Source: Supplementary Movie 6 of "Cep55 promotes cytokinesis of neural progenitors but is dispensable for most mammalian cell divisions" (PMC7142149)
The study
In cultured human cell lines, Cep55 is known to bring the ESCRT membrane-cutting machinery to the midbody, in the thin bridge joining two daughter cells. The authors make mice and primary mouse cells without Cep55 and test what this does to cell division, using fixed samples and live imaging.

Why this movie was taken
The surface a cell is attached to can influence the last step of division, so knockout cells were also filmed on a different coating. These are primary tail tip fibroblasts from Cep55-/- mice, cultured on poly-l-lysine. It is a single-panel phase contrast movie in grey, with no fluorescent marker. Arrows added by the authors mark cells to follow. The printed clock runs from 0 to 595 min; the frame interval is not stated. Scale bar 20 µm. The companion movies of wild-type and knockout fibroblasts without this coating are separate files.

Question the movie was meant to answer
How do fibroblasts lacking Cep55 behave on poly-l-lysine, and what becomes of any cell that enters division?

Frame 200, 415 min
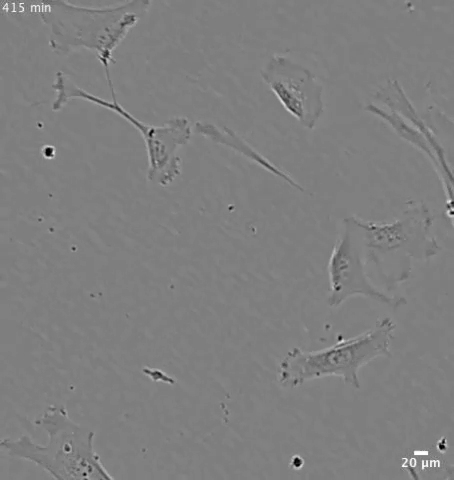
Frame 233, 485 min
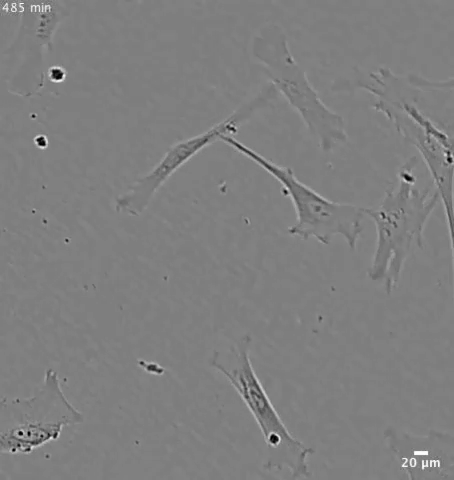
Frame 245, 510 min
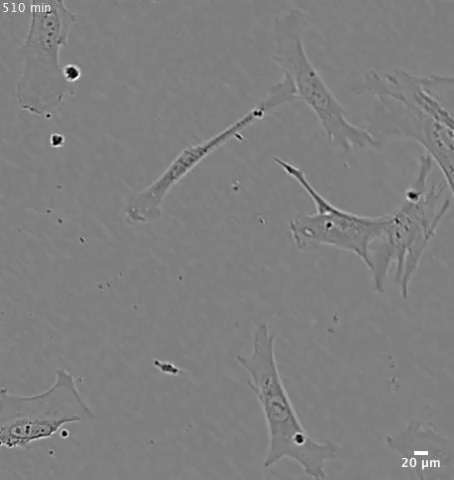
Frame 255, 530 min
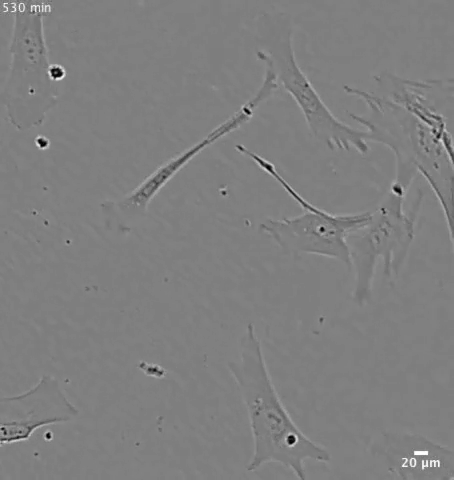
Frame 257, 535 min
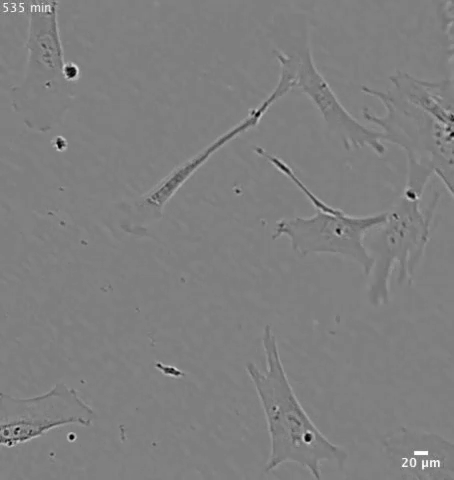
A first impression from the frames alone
A fragment from one fibroblast may be captured and used as another fibroblast's long process. Seen in frames: a first-division daughter sheds the fragment at 410-415 min. It touches the left third-division daughter by 420 min, and an unrelated cell joins its other end by about 440-455 min. From about 475 min a taut process occupies the same line. At 560 min a hole opens at the base of this process. By 570-575 min a separate branched body lies beside the cell, and it is a rod at 595 min. Inference: the fragment may have served as a load-bearing link through adhesion, or may have fused for a time and torn off again. The re-emergence favours adhesion. A fragment moving between cell owners could pass membrane or organelles between fibroblasts. A simple new process laid over or beside the fragment is the main alternative.

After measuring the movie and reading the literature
A cast-off cell piece adopted by another cell
In one event, a long nucleus-free piece torn from a mouse fibroblast was overrun by a different fibroblast, a taut process then lay in the same place, and a separate piece came away about 100 minutes later, so the piece was probably held for a time as that cell's tail, although this unlabelled film cannot exclude a new tail.

This is one event. Who owns each piece, whether membranes fused and whether force was carried cannot be tested in an unlabelled movie.

Migrating fibroblasts often leave their tails behind. Three tails are seen to be shed here, and one has an unusual history. At 410 min a first-division daughter is joined by a thin neck to a long trailing tail; by 415 min the tail is free, about 125 px long, roughly 190 µm by the printed bar. Over the next 40 min it makes small side projections while touching the left third-division daughter. A different cell, the upper daughter of the second division, recognisable by one dark granule, reaches its other end at about 430 min, advances until its nucleus lies against it at 460 min, and contracts over it at 465-470 min. When it spreads again, a taut process runs from it to the left cell.

The line is never empty between shedding and 500 min: a dark ridge covers 63-100% of it, against 0-15% on a parallel control line. The end beside the left cell hardly moves. By 505 min this end has broken and recoiled about 80 µm, which the first reader missed. A bright line crosses the base at 500 min and a gap is present at 510-515 min, before the hole reported at 560 min. A branched body is free at 570 min and becomes a rod.

How do tails of known owner part? Three of three part at a thin neck within one 5-min step; none shows a broad foot with a bright gap lasting about an hour, as this process does. That favours a separate body stuck to the cell.

Evidence against is real. Identity is lost in two images. For the next 15 min no complete boundary is visible, and the boundary measure is low. The granule travels as if the cell were drawing out its own tail. The rod segments about twice as large as the free fragment. Both other shed tails collapsed into balls, and this one did not. A new tail made over the fragment remains a serious rival. The boundary measure cannot judge fusion, since it is low between touching cells too.

None of five other movies shows a clear repeat, but only one could. The source paper, including Supplementary Fig. 12, plots division outcome and timing only. Small shed vesicles held or engulfed by neighbours are known, as is transfer from attached projections. What would be new is the size and the use as a process. One knockout event on poly-l-lysine says nothing about Cep55.

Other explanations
1. The cell overran or absorbed the fragment, then drew out its own tail on the same line and shed that (about 27%). For: the granule's path, the larger rod, no early boundary; tail shedding is common here, 3 seen. Against: the line is never empty, the far end stays put, no second remnant along the line at f243-f248, and it parted by a broad foot, unlike 3 of 3 tails of known owner.
2. Transient fusion, then re-separation (about 10%). For: low boundary values at f229-f231. Against: the measure is also low between touching cells. Untested without dyes.
3. Artefact of projection, splice, drift or repeated frames (about 3%). Repeats are the 5-min hold, drift was corrected, and break and release run over consecutive images.
4. A midbody bridge: unlikely. The fragment is the trailing tail of a cell that divided about 5 h earlier, and the second cell comes from another division.

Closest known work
Nearest: PMC11473597 (opened by keyword passages), migrasome review. Same: migrating cells, including fibroblasts, leave membrane-bound pieces that neighbours can engulf or hold on their surface. Differs, and what is left as new: those are about 2 µm vesicles (50-250 nm retractosomes); here, in 1 event, a roughly 100-200 µm active fragment appears to serve as another cell's process and leave again.

PMC8699393 (opened by keyword passages), cell-projection pumping. Same: cytoplasm passes between touching cells through retracting projections, with micro-fusions proposed; the authors consider uptake of fibroblast fragments and reject it for their system. Differs: attached projections, dye transfer into cancer cells.

PMC12341899 (listing only): movement of enucleated cells. Differs: unicellular organisms.

PMC6702736 (listing only): fibroblast cytofission on re-adhesion. Differs: whole cells separating.

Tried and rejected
Automatic detection of the fragment's end failed because the left cell crosses the same axis; fixed-line occupancy was used and the end read by eye. Segmented area could not identify the fragment and leans against it. The boundary measure could not prove or exclude fusion: touching cells scored low, and it scored low at f269-f274 beside a visible gap. The first registration call failed on a library argument and was rewritten. The earlier report gave the other shed tail as unfollowed; it and a third are now followed.

